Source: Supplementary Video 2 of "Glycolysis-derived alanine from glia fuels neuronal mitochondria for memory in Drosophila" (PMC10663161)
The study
The authors train adult flies to associate an odour with electric shocks, knock down metabolic genes in chosen neurons or glia, and use genetically encoded sensors in living flies to test how glucose and its products are used by mushroom body (MB, the olfactory memory centre) neurons and the surrounding glia.

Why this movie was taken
It illustrates the glucose measurement in MB neuron cell bodies. The FRET glucose sensor FLII12Pglu-700μδ6 is expressed in MB neurons (13F02-LexA>LexAop). In vivo two-photon imaging of the exposed brain of a female fly, excitation 820 nm, one image per second. Top: YFP channel; bottom: CFP channel of the same field. The YFP/CFP ratio goes up when glucose goes up and down when it goes down. Validamycin A (ValA), an inhibitor of trehalase, the enzyme that splits trehalose into glucose, is added at 100 s according to the caption (final 4 mM). Printed clock 1 to 993 s. No scale bar; the fly's training is not stated.

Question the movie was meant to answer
Do the YFP and CFP signals in the MB neuron cell bodies change after ValA is added, and if so how and when?

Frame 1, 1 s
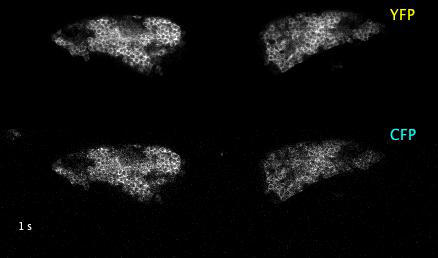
The two clusters are Kenyon cell bodies, the intrinsic neurons of the left and right mushroom bodies, packed in the cortex of a living fly's brain. Each neuron fills a thin shell of cytoplasm with the glucose sensor, while its large nucleus largely excludes it, so the somata appear as tightly packed rings in both channels. The dark gaps within the clusters probably hold cells that do not express the driver, trachea or tissue outside the focal plane. Cortex glia, known from other work to wrap these somata, carry no sensor and are invisible here.

Fly haemolymph carries much of its sugar as trehalose, which trehalase splits into two glucose molecules. Work in flies points to glia as a major site of trehalose processing and a source of fuel for neurons. Neuronal glucose therefore reflects a balance between supply and consumption. ValA should cut the trehalose-derived supply, so continued consumption would be expected to drain the pool: FRET would weaken, YFP fall and CFP rise.

Now, before the drug, the neurons are at baseline, with intact somata and clear signal from both fluorophores. One frame cannot give the glucose concentration, show whether it is steady, or reveal how fast the cells use it.

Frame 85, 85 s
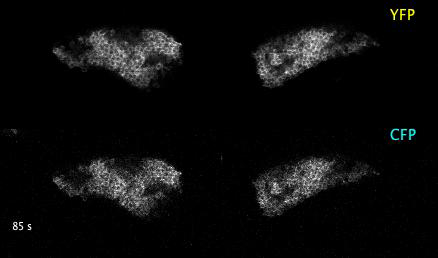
The Kenyon cells hold their glucose pool roughly steady through the first 71 s, with trehalase uninhibited. After a rise of about 4% in the first seconds, the YFP/CFP ratio has no significant trend in either cluster, as expected if supply matches consumption. The brain also drifts away and back around 7 and 55 s without a lasting change in the ratio.

Between 71 and 73 s the brain moves abruptly and different somata come into view, including, by 85 s, a small island of cells within a dark gap in one cluster. At that same moment the YFP/CFP ratio steps down by about 14% in both mushroom bodies and stays there. In one cluster YFP dims; in the other CFP brightens. All parts of both clusters step down by 10 to 15%.

A step complete within about two seconds and nearly equal across both hemispheres is too fast and uniform for neurons burning through their glucose. A change in the optical path or recording conditions, perhaps as the bath was handled, is a better guess; the frames cannot tell which. From here, later changes must be compared with the level after the step.

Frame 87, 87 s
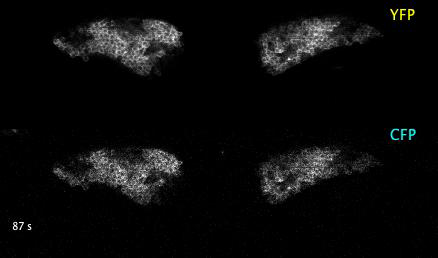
The brain swings back from a brief excursion, and glucose in the Kenyon cells shows no change. Between 85 and 87 s both clusters move the same way by roughly two to three soma widths, in YFP and CFP alike. By 87 s nearly the same somata are back in the optical plane as at 79 s, so the excursion near 85 s was elastic and reversible, with some tilt or movement in depth, since the gaps and islands changed shape during it.

The YFP/CFP ratio stays within about 2% through this large movement. That is useful: displacement changes which cells are sampled and how bright they look, but barely alters the ratio, because both fluorophores sit in the same sensor molecule. Spots that brighten around the gap in one cluster do so in both channels and are more likely cells or sensor-rich cytoplasm entering focus than a glucose signal.

Muscle contraction in the living fly, or fluid disturbance, would move the tissue this way. The ratio remains at the lower level reached at 73 s, and ValA is not due until 100 s.

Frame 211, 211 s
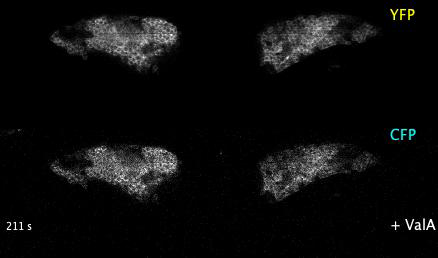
The Kenyon cells lose only a little apparent glucose in the first 110 s of ValA. The YFP/CFP ratio slides down by 5 to 6% in both clusters between 87 and 211 s. In one cluster CFP rises by about 7% with YFP flat; in the other YFP dims by about 7% with CFP nearly flat. The ratio was already drifting down slightly before 100 s and nothing abrupt marks the addition, so this slide could be early depletion or slow settling and bleaching.

A lag makes sense. ValA must reach trehalase, probably across the glial barrier, and as a competitive inhibitor (PMC10455558) it must outcompete trehalose; neurons must then use up glucose already present. If resting glucose is well above the sensor's affinity, near 0.7 mM as its name indicates, an early fall would also barely change FRET.

The brain now makes short excursions about ten times per 100 s, returning after each, on top of a slow drift that brings part of the pre-73 s view back. The ratio does not return with it, so the earlier step was not simply a reversible change of plane. The somata remain recognisable rings, giving no sign of gross damage.

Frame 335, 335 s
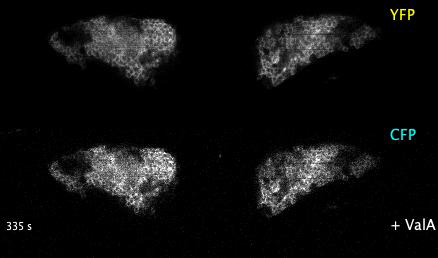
The Kenyon cells are now clearly losing glucose, almost four minutes into ValA. Between 211 and 335 s the YFP/CFP ratio falls by more than a quarter in both clusters: CFP brightens by about a third while YFP dims by only a few percent. Roughly half of the gap below the level just before ValA opens in this time or before it. The loss accelerates, from several percent per minute until about 250 s to around 20% or more per minute after 300 s, which fits a pool that was first buffered, or above the sensor's sensitive range, and is now draining as neurons consume glucose that trehalase no longer replaces.

The individual channels are uneven: both are low near 313 s and brighten by 335 s as the clusters extend and other somata enter the plane. The ratio falls smoothly through this and through the repeated excursions, so focus and movement do not produce it. Both hemispheres fall together. YFP bleaching should not start suddenly minutes into constant imaging, although a pH effect on YFP remains possible.

Slow ValA entry would give the same delay as a buffered pool. The somata remain recognisable rings, so gross damage is an unlikely cause.

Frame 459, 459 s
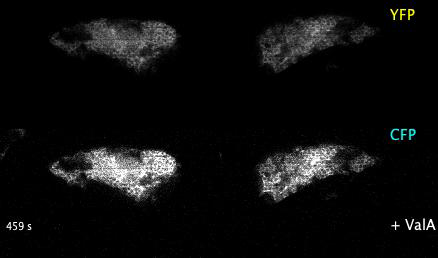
The Kenyon cells complete most of their glucose loss, about six minutes into ValA. From 335 to 459 s the YFP/CFP ratio falls by a further 38% in both clusters, YFP dimming by 16 to 20% and CFP brightening by about 30%, the opposed change expected as glucose leaves the sensor and FRET weakens. The fall is steepest around 345 to 360 s, slows after about 390 s and is nearly flat by 430 to 450 s.

Neurons probably keep using glucose while blocked trehalase no longer replaces it. Every part of both clusters reaches half of its fall within about 15 s of the others, near 328 s, and follows the same curve. This synchrony fits a shared supply being cut rather than cells failing one by one.

The CFP display saturates in up to a tenth of one cluster, but regions with no saturated signal level off at the same time, so the slowing is real in the sensor signal. Movement continues without splitting the channels. A loss that starts late, steepens and stops is not how steady bleaching behaves; acidification, which can quench YFP, is not excluded. Rings are still seen at cluster edges but are harder to resolve in the crowded middle.

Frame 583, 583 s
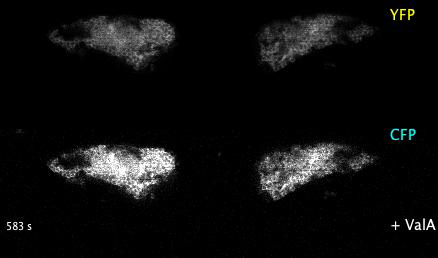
The Kenyon cells stay in the low-glucose state they had entered by 459 s, about eight minutes into ValA, and the steep fall is over. The YFP/CFP ratio drops only another 2 to 3% by 583 s. YFP holds, while CFP brightens by a few percent, more in one cluster than the other. Nothing turns back toward baseline, so no other sugar source is visibly refilling the neurons.

The levelling could mean that consumption has dropped to match a small residual supply, from incompletely inhibited trehalase or glial stores. The sensor could also be near the bottom of its range and blind to further loss, so the plateau does not prove a new steady state. Display saturation of CFP is not the reason: dim ends of the clusters with no saturated signal level off in the same way.

The clusters keep making brief excursions about every ten seconds, of which the stretch near 541 s is one, and return each time; the channel imbalance outlasts them all. Steady YFP under unchanged imaging also argues that bleaching is slow. Rings remain visible in the thin arms and at the edges.

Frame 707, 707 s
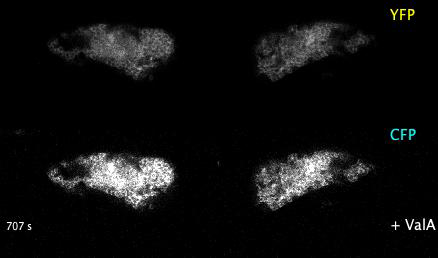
The Kenyon cells remain low in glucose about ten minutes into ValA, with almost no further loss. The YFP/CFP ratio slips by only 1 to 2% between 583 and 707 s in both clusters. YFP is essentially unchanged and CFP is held or a touch brighter. Such a small slide could be a last tail of depletion, very slow preferential loss of YFP, or residual drift; it is far slower than the fall before 430 s.

Neither channel turns back, so any glucose from residual trehalase activity or glial stores is not visibly restoring the pool. Both mushroom bodies behave alike, as expected if they share a trehalose-derived supply.

The brain keeps up its frequent excursions, and the slow drift brings a bright patch into the middle of one cluster. The patch is bright in YFP as well as CFP and its region has about the same ratio as its neighbours, so it is probably sensor-rich cytoplasm or bundled neurites entering the plane rather than a group of cells with different glucose. Rings can still be made out at the cluster edges, with no sign of gross damage.

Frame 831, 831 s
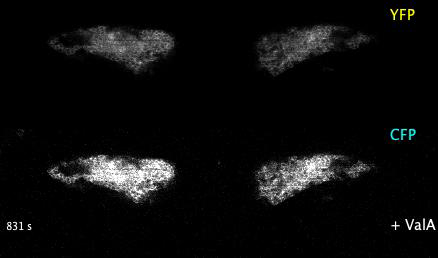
The Kenyon cells remain in their low-glucose state about twelve minutes into ValA, with no recovery. From 707 to 831 s the YFP/CFP ratio moves by only 1 to 2%, downward, in both clusters. YFP and CFP rise or dip together by several percent as the tissue moves, but average YFP does not decline and CFP stays strong.

The flat YFP matters: if the sensor's YFP were bleaching fast enough to explain the earlier fall, it should go on dimming under the same imaging. It does not, which strengthens glucose depletion as the main cause of the steep phase. What holds the level now is open: consumption may match a small residual supply, or the sensor may be near the bottom of its range.

The clusters alternate between flattened and stretched postures repeatedly, still about ten excursions per 100 s, in both channels together. The ratio varies by only about 1% with posture, so the imbalance does not depend on it. Muscle or gut contractions are a likely cause of the movement. Rings are plain in the thin arm of one cluster and less distinct where somata crowd.

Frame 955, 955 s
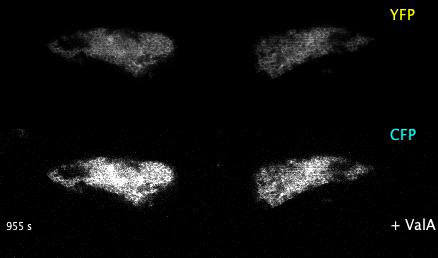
The Kenyon cells stay in their low-glucose state about fourteen minutes into ValA, with no visible refilling and little further loss. The clusters at 955 s lie in nearly the same flattened posture, with nearly the same somata in view, as at 831 s, which makes this a fair comparison. YFP and CFP are both held, and the YFP/CFP ratio changes by about 1% or less.

Nearly all the loss came earlier: about a sixth had occurred by 250 s, half by about 330 s and some 95% by 459 s. The neurons now probably use glucose about as fast as a small residual supply delivers it, or the sensor is near its floor; the two look identical here. YFP has not declined appreciably for some eight minutes of continuous imaging, so bleaching contributes little.

The brain keeps making its repeated short excursions, and CFP stays strong relative to YFP throughout. Rings persist in the thin arms and at cluster edges though they are blurred in the middle, so prolonged low glucose has caused no visible gross damage.

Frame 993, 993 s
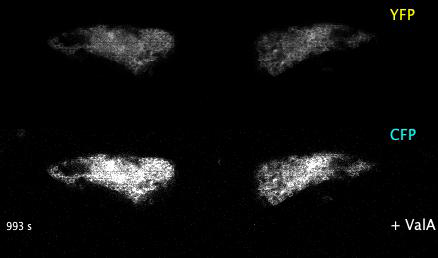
The Kenyon cells end the recording still in their low-glucose state, almost fifteen minutes into ValA, with no further loss or recovery visible in the last 38 s. YFP stays dim and CFP strong in both mushroom bodies. The brain leaves its flattened posture by 961 s, stretches and is flat again by 993 s, and the channel imbalance survives every posture.

Over the whole movie, the YFP/CFP ratio slides slowly from the addition, falls steeply from about 250 s, is half down by about 330 s and levels off by about 430 to 450 s. It ends roughly 60% below its level just before ValA in both clusters. A separate, abrupt drop of about 14% at 73 s preceded the drug and was too fast to be metabolic. The simplest reading is that these neurons keep consuming glucose and depend on trehalase to replace it, probably through surrounding glia, although the sensor here cannot show where trehalase acts. The slow onset probably combines inhibitor entry, a buffered pool and a sensor near the top of its range.

Without a vehicle control, a pH effect on YFP remains possible; bleaching alone is unlikely because YFP holds steady after about 450 s. Rings persist at the cluster edges, so gross damage is unlikely.

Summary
Kenyon cells, the mushroom body's intrinsic neurons, hold a glucose pool set by the balance of supply and use. Other work shows that the fly's barrier glia take up circulating trehalose and glucose (PMC7863721); trehalase then releases glucose from trehalose. From 1 to 71 s, before ValA, the YFP/CFP ratio is steady, consistent with balance. At 71 to 73 s the brain moves abruptly and the ratio steps down by about 14% in both clusters within two seconds, too fast and uniform for metabolism. In the first 110 s of ValA the ratio slides by only 5 to 6%. It then falls steeply from about 250 s, is half down by about 330 s, falls fastest around 345 to 360 s and levels off by 430 to 450 s, as YFP dims and CFP brightens. This is expected if FRET weakens while neurons use glucose that is no longer replaced. Later change is only a few percent, with no recovery by 993 s. Residual supply may then match use, or the sensor may be near its floor.

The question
Yes: after ValA, YFP falls and CFP rises in both cell body clusters, and the YFP/CFP ratio ends about 60% below its level just before the drug, indicating lower glucose. The change is delayed: slight at 211 s, half complete by about 330 s, about 95% complete at 459 s, and maintained to 993 s. The frames at 211, 335 and 459 s show it best. The brain moves about ten times per 100 s, yet the ratio varies only about 1% with posture, and parts of the clusters where CFP never saturates follow the same course, so neither motion nor saturation makes the result. The movie answers whether, in which direction and when the signals change, but only partly why. Bleaching is a poor explanation, because YFP holds steady for nine minutes after the fall. Without a vehicle control, a pH effect on YFP or a response to the addition itself cannot be excluded.

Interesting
First, the fall is delayed, steep and then stops. Inhibitor entry, buffering by stored sugar and slow neuronal use could each set the lag, and so could resting glucose above the sensor's sensitive range. I am sure of the lag, not its cause. In the companion movie of a glucose sensor in cortex glia, ValA is followed by slow dimming without such a steep phase, but that sensor has one channel and its focal plane shifts, so the contrast is only suggestive. Tests: vary the ValA dose, calibrate the sensor in place, measure glial and neuronal glucose together, and knock down trehalase in glia.

Second, the fall is synchronous. Twelve regions of each cluster reach half of their fall within about 15 s of one another, in both hemispheres, and follow nearly the same curve. CFP is uneven within a cluster, but YFP is uneven in the same places, so expression or depth explains it better than Kenyon cell subtypes using glucose differently. This points to a supply shared by all these somata. My confidence in the synchrony is high, in its cause moderate. Tests: subtype-specific drivers and motion-corrected single-soma ratios.

Third, the abrupt ratio step at 73 s comes before the stated addition. In the companion glial movie, brightness halves for several seconds just after 100 s, when ValA is added; nothing similar is seen here at 100 s. Bath handling at 73 s is therefore possible, but only a guess. Tests: a vehicle addition and a glucose-insensitive sensor imaged in the same way.

